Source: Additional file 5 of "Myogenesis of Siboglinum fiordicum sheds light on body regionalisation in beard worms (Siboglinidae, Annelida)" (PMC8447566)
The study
The authors describe how muscles and body divisions form in larvae of the tube-dwelling annelid Siboglinum fiordicum, using phalloidin staining with confocal microscopy and electron microscopy. They also film live larvae at successive stages to relate anatomy to movement.

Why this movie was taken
It records the behaviour of the oldest larval stage studied, the competent larva (up to about 900-1000 µm long), on sediment. Larvae came from females collected at 18-35 m in Norway; competent larvae were raised from metatrochophores in laboratory culture for 1-2 weeks. This is a single colour view of a live larva, filmed with an iPhone 6S on a stereomicroscope; no fluorescent marker or experimental treatment is given. A printed label reads "competent larva, burying with the anterior end down". The dark object beside the larva is not identified. No scale bar or clock is printed, and frame interval and playback speed are not stated.

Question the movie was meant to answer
How does a competent larva move on the sediment, which parts of its body move, and does its position change?

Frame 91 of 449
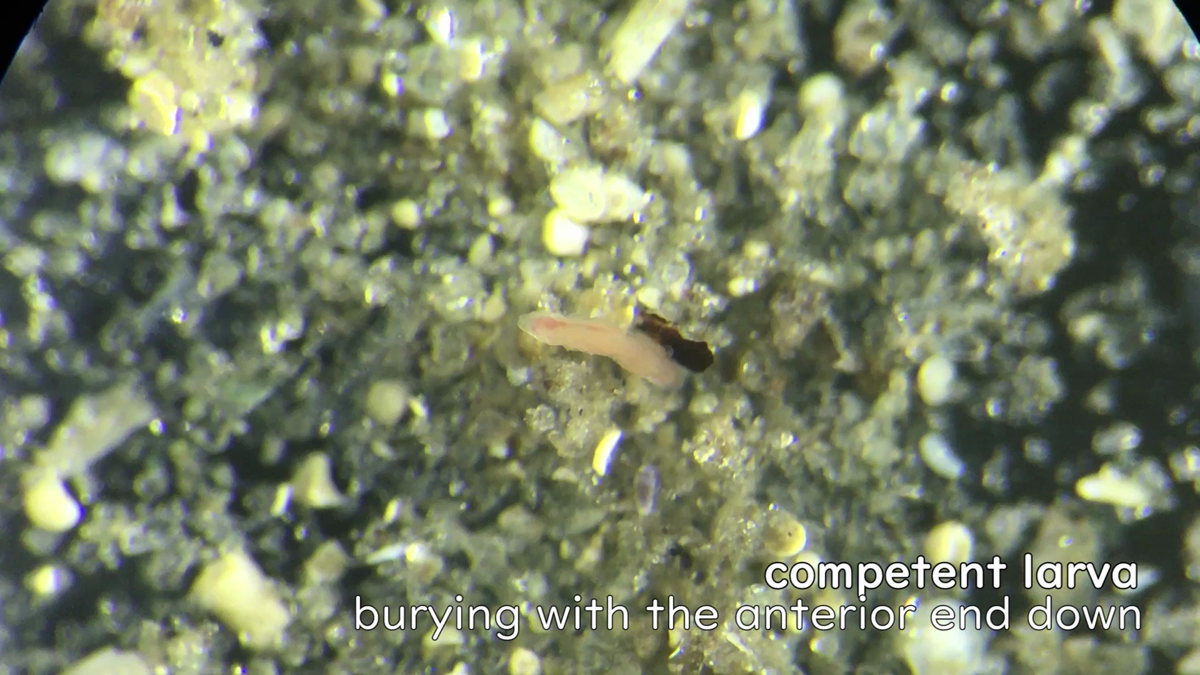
A competent larva of *Siboglinum fiordicum*, a beard worm close to settlement, is lying exposed on the sediment it would have to enter to begin tube life. Its body is slender and gently curved. In annelid larvae like this one, longitudinal muscles shorten and bend the body while circular fibres narrow and lengthen it, both working against fluid and soft tissue as a hydrostatic skeleton. Ciliary bands can add gliding, and chaetae can grip the substrate; larvae of this species near metamorphosis carry both, with chaetae on the trunk and first opisthosomal segment (PMC9613708), but neither is resolved here. Adult siboglinids lack a mouth and gut and depend on bacteria that settled larvae acquire from their surroundings, so reaching suitable sediment matters.

The larva's two ends differ. One tapers to a translucent tip with a reddish patch behind it, continuing as a thin streak along the body. This is probably haemoglobin-bearing blood in a main vessel, but blood could be conspicuous at either end, so it does not show which end is the head. The opaque, pinkish trunk probably owes its colour to maternal yolk, which still packs the gut of larvae at this stage (PMC9613708). The opposite end is blurred beside the unidentified dark object, so it may lie at a different depth.

The label announces head-first burial, but most of the body is still visible. The movie will test which regions bend, extend or anchor, and whether that effort actually moves the larva.

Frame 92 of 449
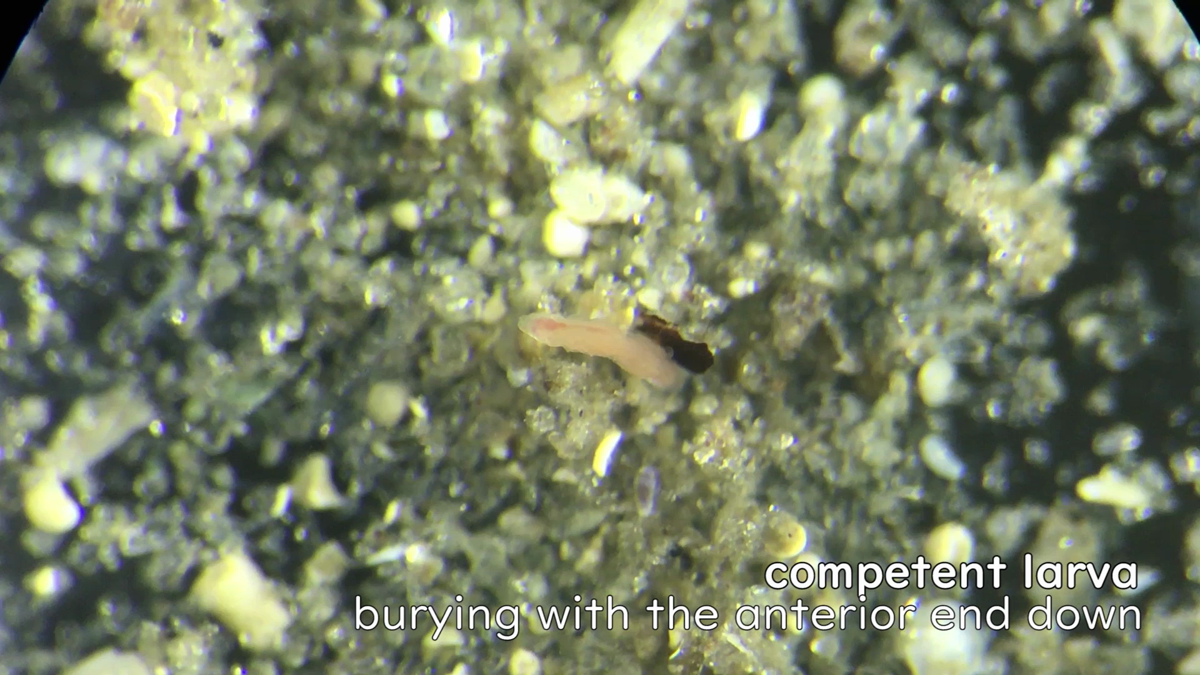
The larva holds its posture over this single-frame step. Its gentle bend, body width and both ends keep the same place relative to the neighbouring grains and the dark object, so no stroke of bending, lengthening or forward travel can be read here. One frame is probably too short to show a slow muscular wave, so this does not mean the body wall is relaxed: longitudinal and circular muscles could be holding steady tension against the internal fluid, or the larva could be pausing between efforts.

The reddish streak behind the tapered tip looks slightly more continuous than before, but the difference is no larger than image sharpness could produce, so it is not evidence of blood being pumped. The surrounding sediment also stays put, giving no sign yet that the larva is pushing grains aside. Polarity and burial remain open.

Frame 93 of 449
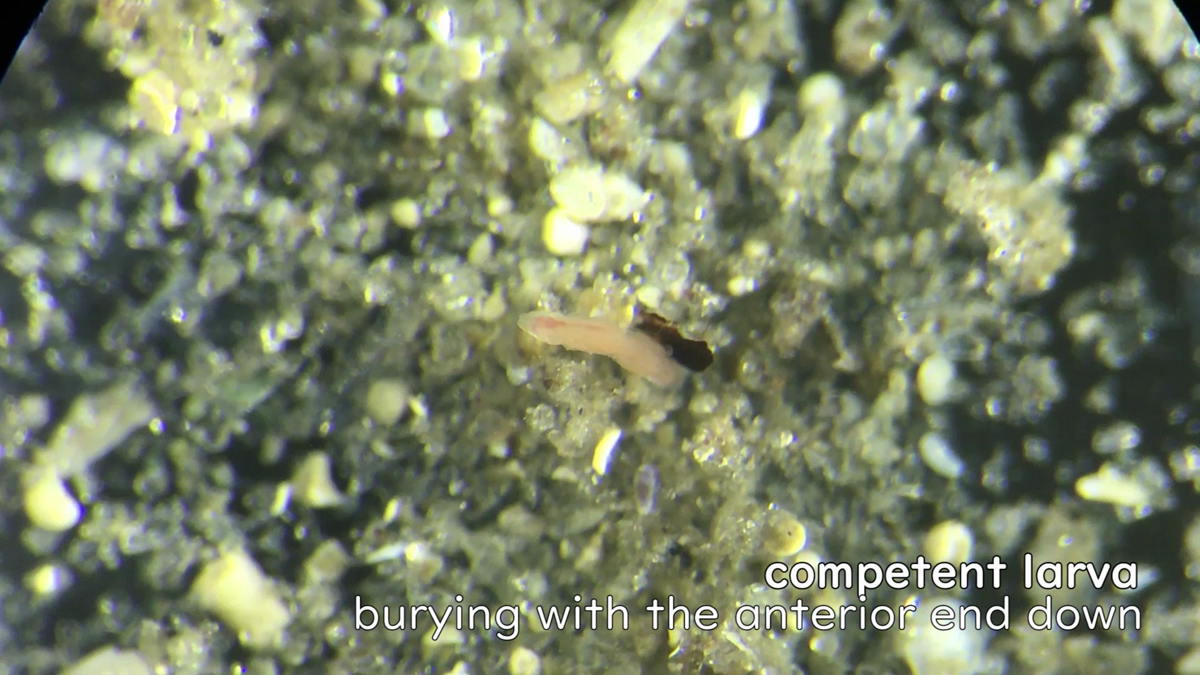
The larva again shows no movement of its own. Its tapered tip, gentle bend and blurred far end keep their relation to one another and to the dark object, and the very slight displacement of the body is shared by the surrounding grains, so it belongs to the whole field and not to crawling. No region has thickened, thinned or shortened, which is what a travelling contraction of the longitudinal or circular muscles would produce.

The reddish patch and streak behind the tip still follow the same course, with only small differences in crispness. This fits a fixed internal structure, probably a blood vessel, but gives no evidence of a pulse. Two consecutive steps without a stroke mean that any muscular effort now is either static or too slow to resolve at this spacing. Neither end is visibly penetrating deeper, so burial has not measurably advanced.

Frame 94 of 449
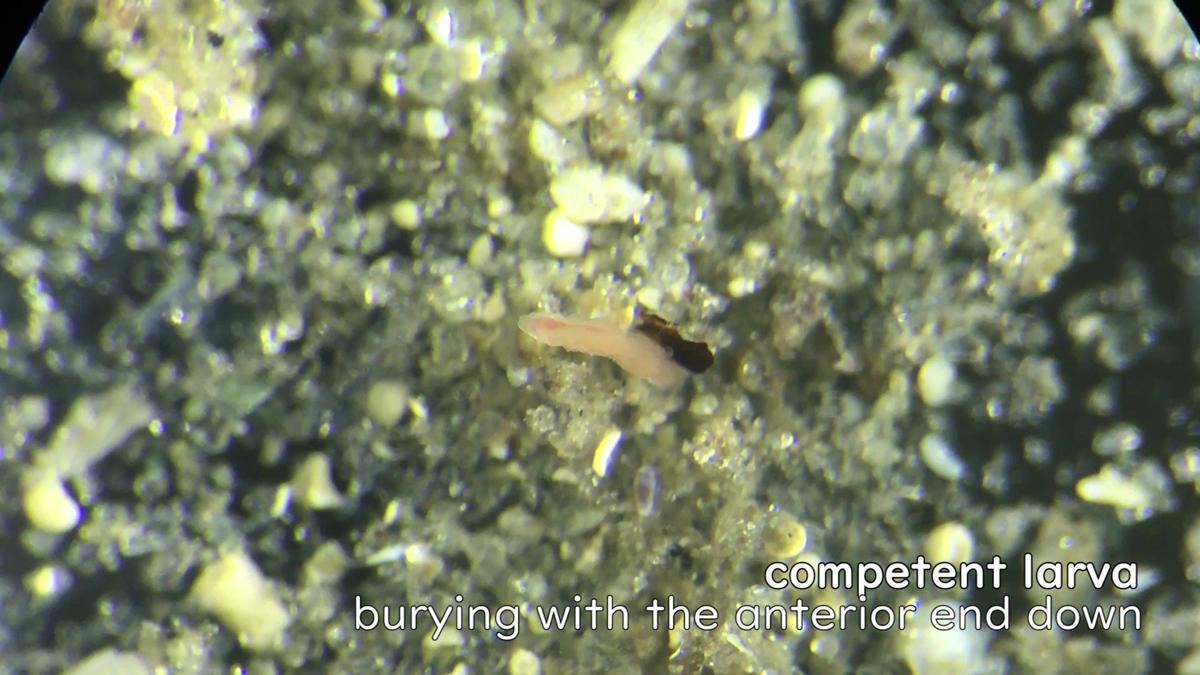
The larva is still holding its pose, with no bend, shortening or advance through this third step. Its tapered tip, the lower flank of its body and the blurred end against the dark object all keep their outline and their place among the grains. The reddish streak also keeps its course and width, so no pulse shows.

The stillness says little about whether the larva is active. If these are consecutive video frames at an ordinary phone rate, which is not stated, the three steps together cover only about a tenth of a second. A body-wall contraction in a small annelid larva would probably take longer than that to become obvious. Ciliary beating could also continue unseen, but it is not producing measurable gliding here. The grains around both ends are undisturbed, so burial has not visibly progressed and the leading end remains undecided.

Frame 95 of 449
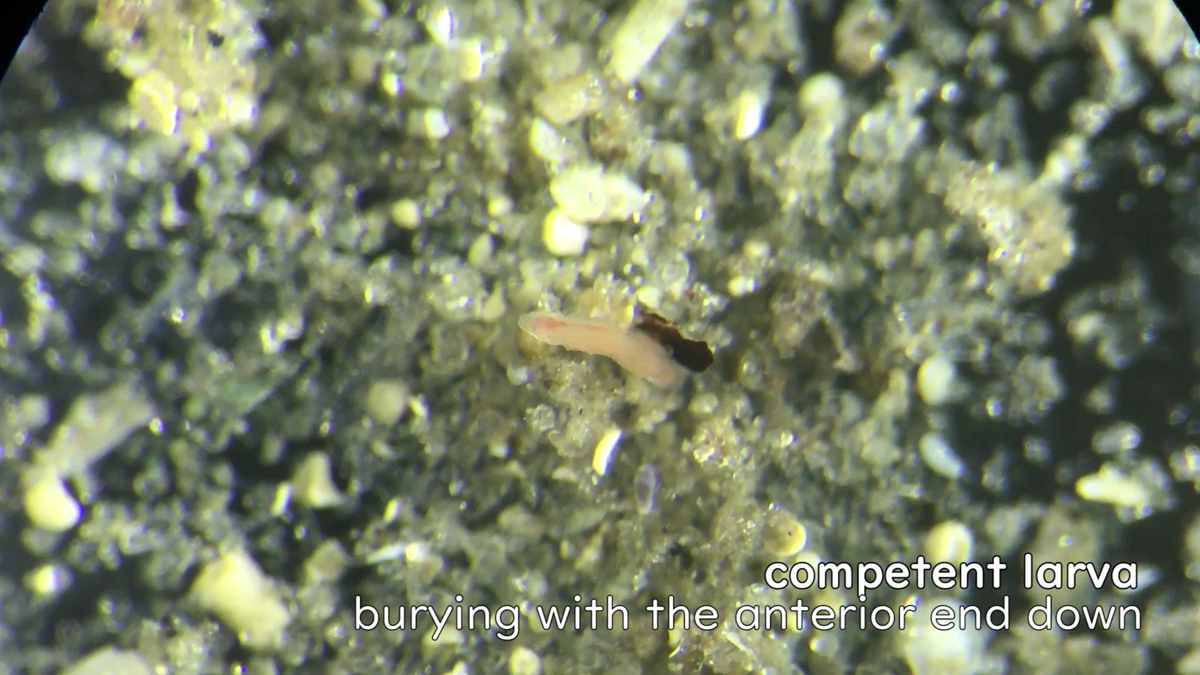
The larva still makes no visible stroke. Its body keeps the same bend, length and width, and both ends hold their places against the grains and the dark object. The reddish streak looks a little crisper near the tapered tip, but its course and extent are unchanged, so it still gives no evidence of pumped blood. Distant grains also keep their arrangement, so neither the larva nor any current it might drive is stirring the sediment.

The label says the anterior goes down, so if the blurred end really lies deeper, that end could be the head. Only a visible probing or sinking movement would decide between the two ends. For now, the larva's position has not changed and no body region can be identified as driving burial.

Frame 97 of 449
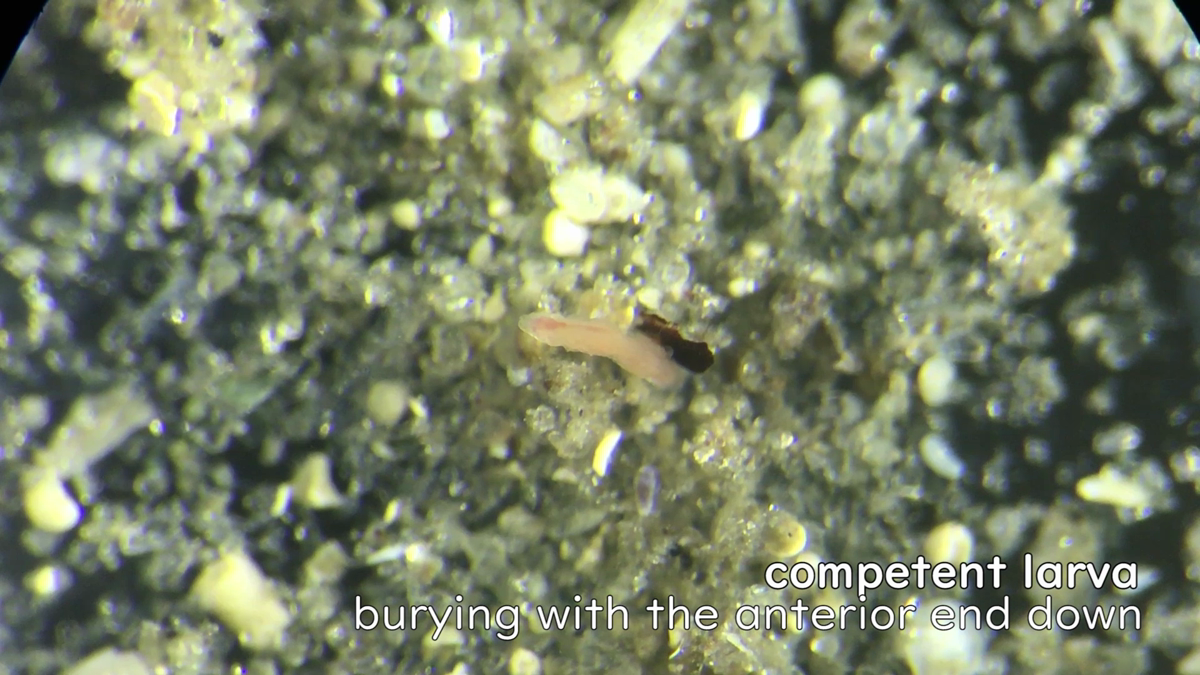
The larva still holds its posture through this slightly longer step. Its bend, length and width do not change, and neither end shifts against the adjacent grains or the dark object. No bending stroke or wave of thickening has passed along the body wall, and burial has not advanced.

One standing feature may bear on muscle state. The lower flank behind the tapered tip has a faintly scalloped edge, while the opposite side looks smoother. Shortened longitudinal muscle on that side could wrinkle the epidermis in this way, but so could fixed surface relief or adhering particles. The scallops do not move along the body, so they do not reveal a travelling contraction.

The reddish streak is also unchanged, giving no sign of pumping. The larva could be resting or holding steady tension, and this interval cannot separate the two or show which end leads.

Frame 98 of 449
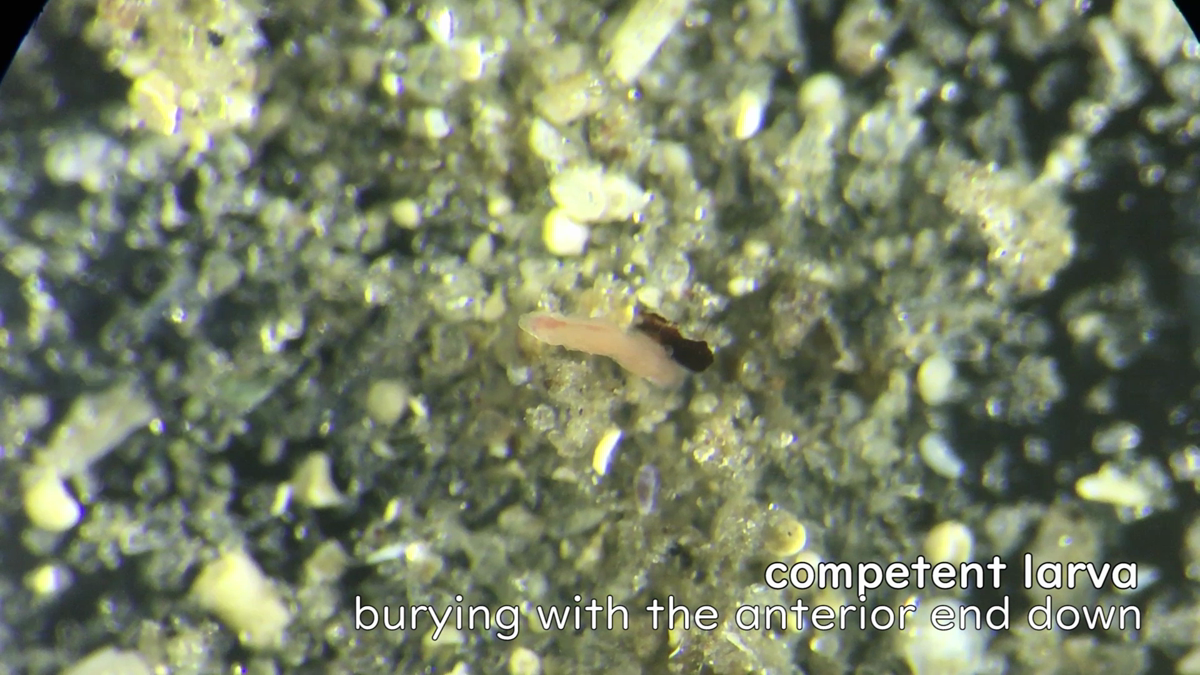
The larva makes no visible stroke over this single-frame step. Its bend, body width and far end keep their place beside the grains and the dark object, and the reddish streak holds its course and width, again without a pulse.

The clear tip, however, has not been perfectly still. Summed over the steps so far it has edged inward by a little under half a percent of body length, while the dark object and surrounding grains have stayed put. That is too little to see in any one step, but its steady direction suggests that longitudinal muscle near the tip is shortening very slowly, not simply resting.

The scalloped flank stays where it was, which fits fixed surface relief or a steady contraction beneath and argues only against a fast-moving wave. The sediment away from the larva keeps its arrangement, so there is no sign of a current strong enough to shift grains. Neither the leading end nor the region that drives burial can yet be identified.

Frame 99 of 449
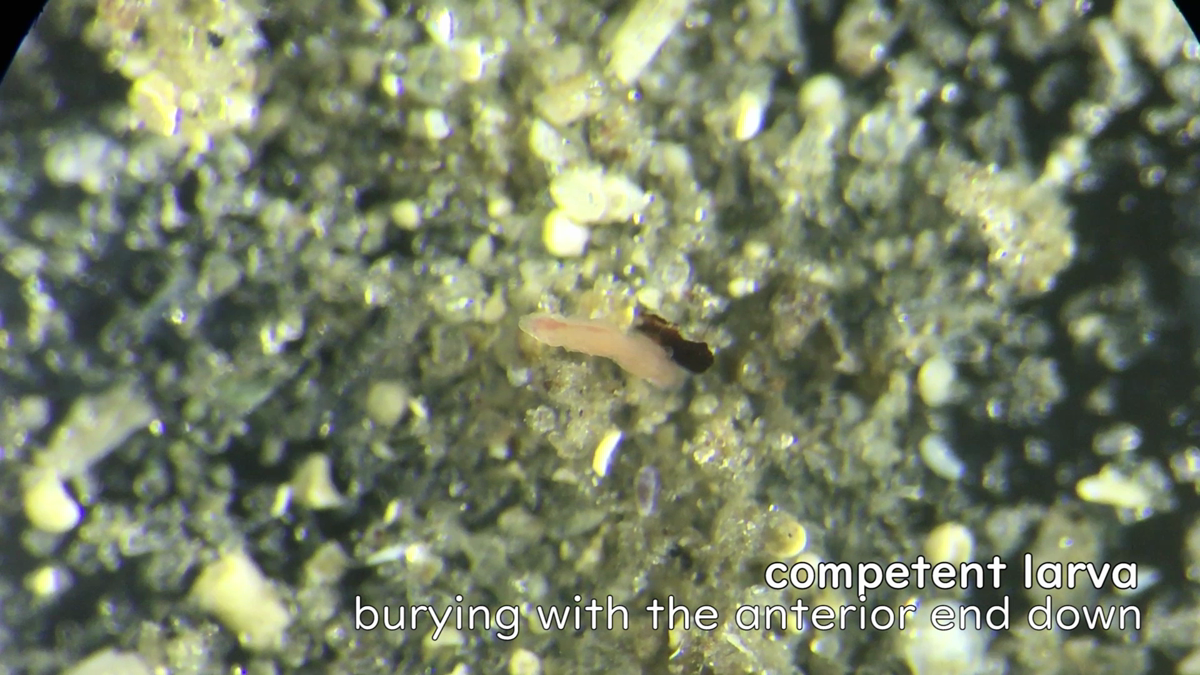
The larva continues to draw its clear tip in by an amount too small to see in one step, part of the slow inward creep that now totals about half a percent of body length. Its bend and width are unchanged, and its far end still lies against the dark object, so the shortening is confined to the region near the tip and burial has not advanced. The scalloped flank looks slightly sharper, but the bumps have neither shifted along the body nor deepened, which leaves fixed relief and longitudinal tension equally possible.

The reddish streak keeps its course, and grains well away from the larva hold their arrangement, so neither pumped blood nor a grain-moving current is evident. The leading end stays unresolved.

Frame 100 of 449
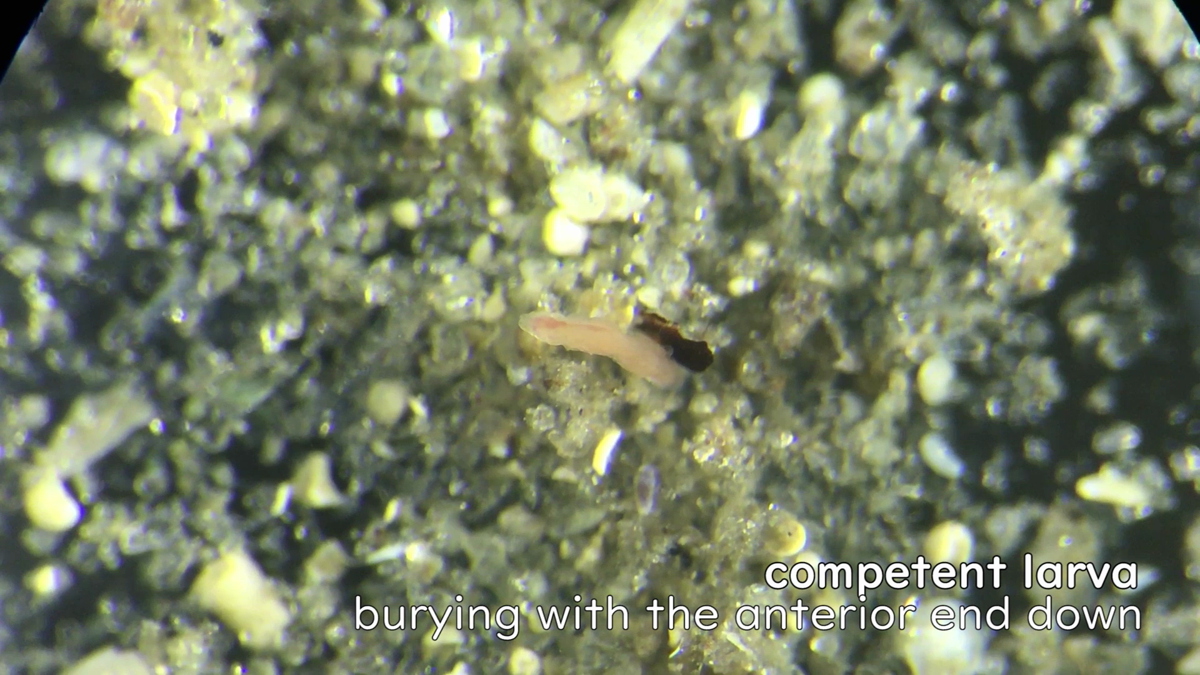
The larva shows no stroke in this step, and no region of the body wall visibly swells or bends. Its far end keeps its place beside the dark object, and the slow inward creep of the clear tip adds too little to see on its own.

The scalloped flank looks smoother now and the clear tissue at the tip slightly more distinct, but both differences are within the frame-to-frame variation in sharpness. The scallops have not travelled, so this softening is not evidence that longitudinal muscle has relaxed, and their apparent depth is a poor guide to muscle tension. The reddish streak keeps its course without a pulse, and distant grains show no current.

A gentle, sustained contraction near the tip explains the creep better than full rest. Burial has not measurably progressed, and the leading end is still undecided.

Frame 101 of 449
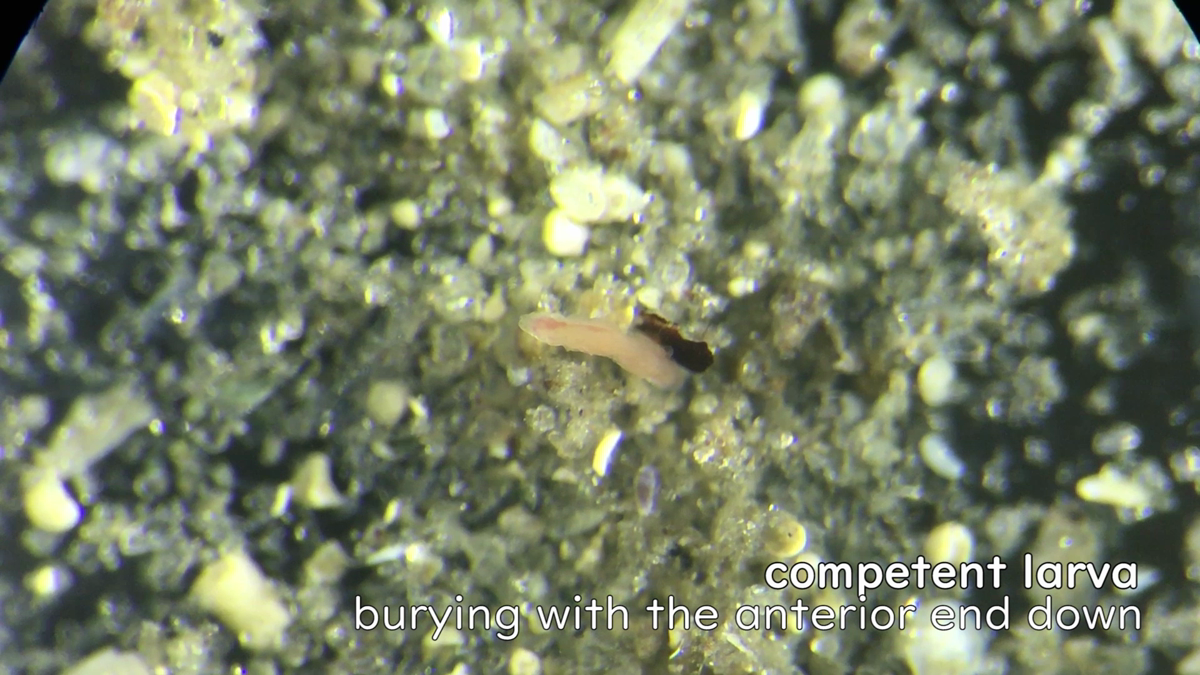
The larva does not visibly move in this step. Its bend and width are unchanged and its far end stays beside the dark object, so no stroke has passed along the body wall and burial has not advanced. The clear tip is only about half a percent of body length inside its first position, the sum of a slow creep and not a movement that can be seen here. The reddish streak and scalloped flank hold their courses, giving no sign of pumped blood or a travelling contraction.

Loose grains well away from the larva keep their arrangement as well, so it is not driving a current strong enough to shift them, although weaker ciliary flow could go unseen. Slow longitudinal shortening confined to the tip region remains the simplest reading, and the leading end is still undecided.

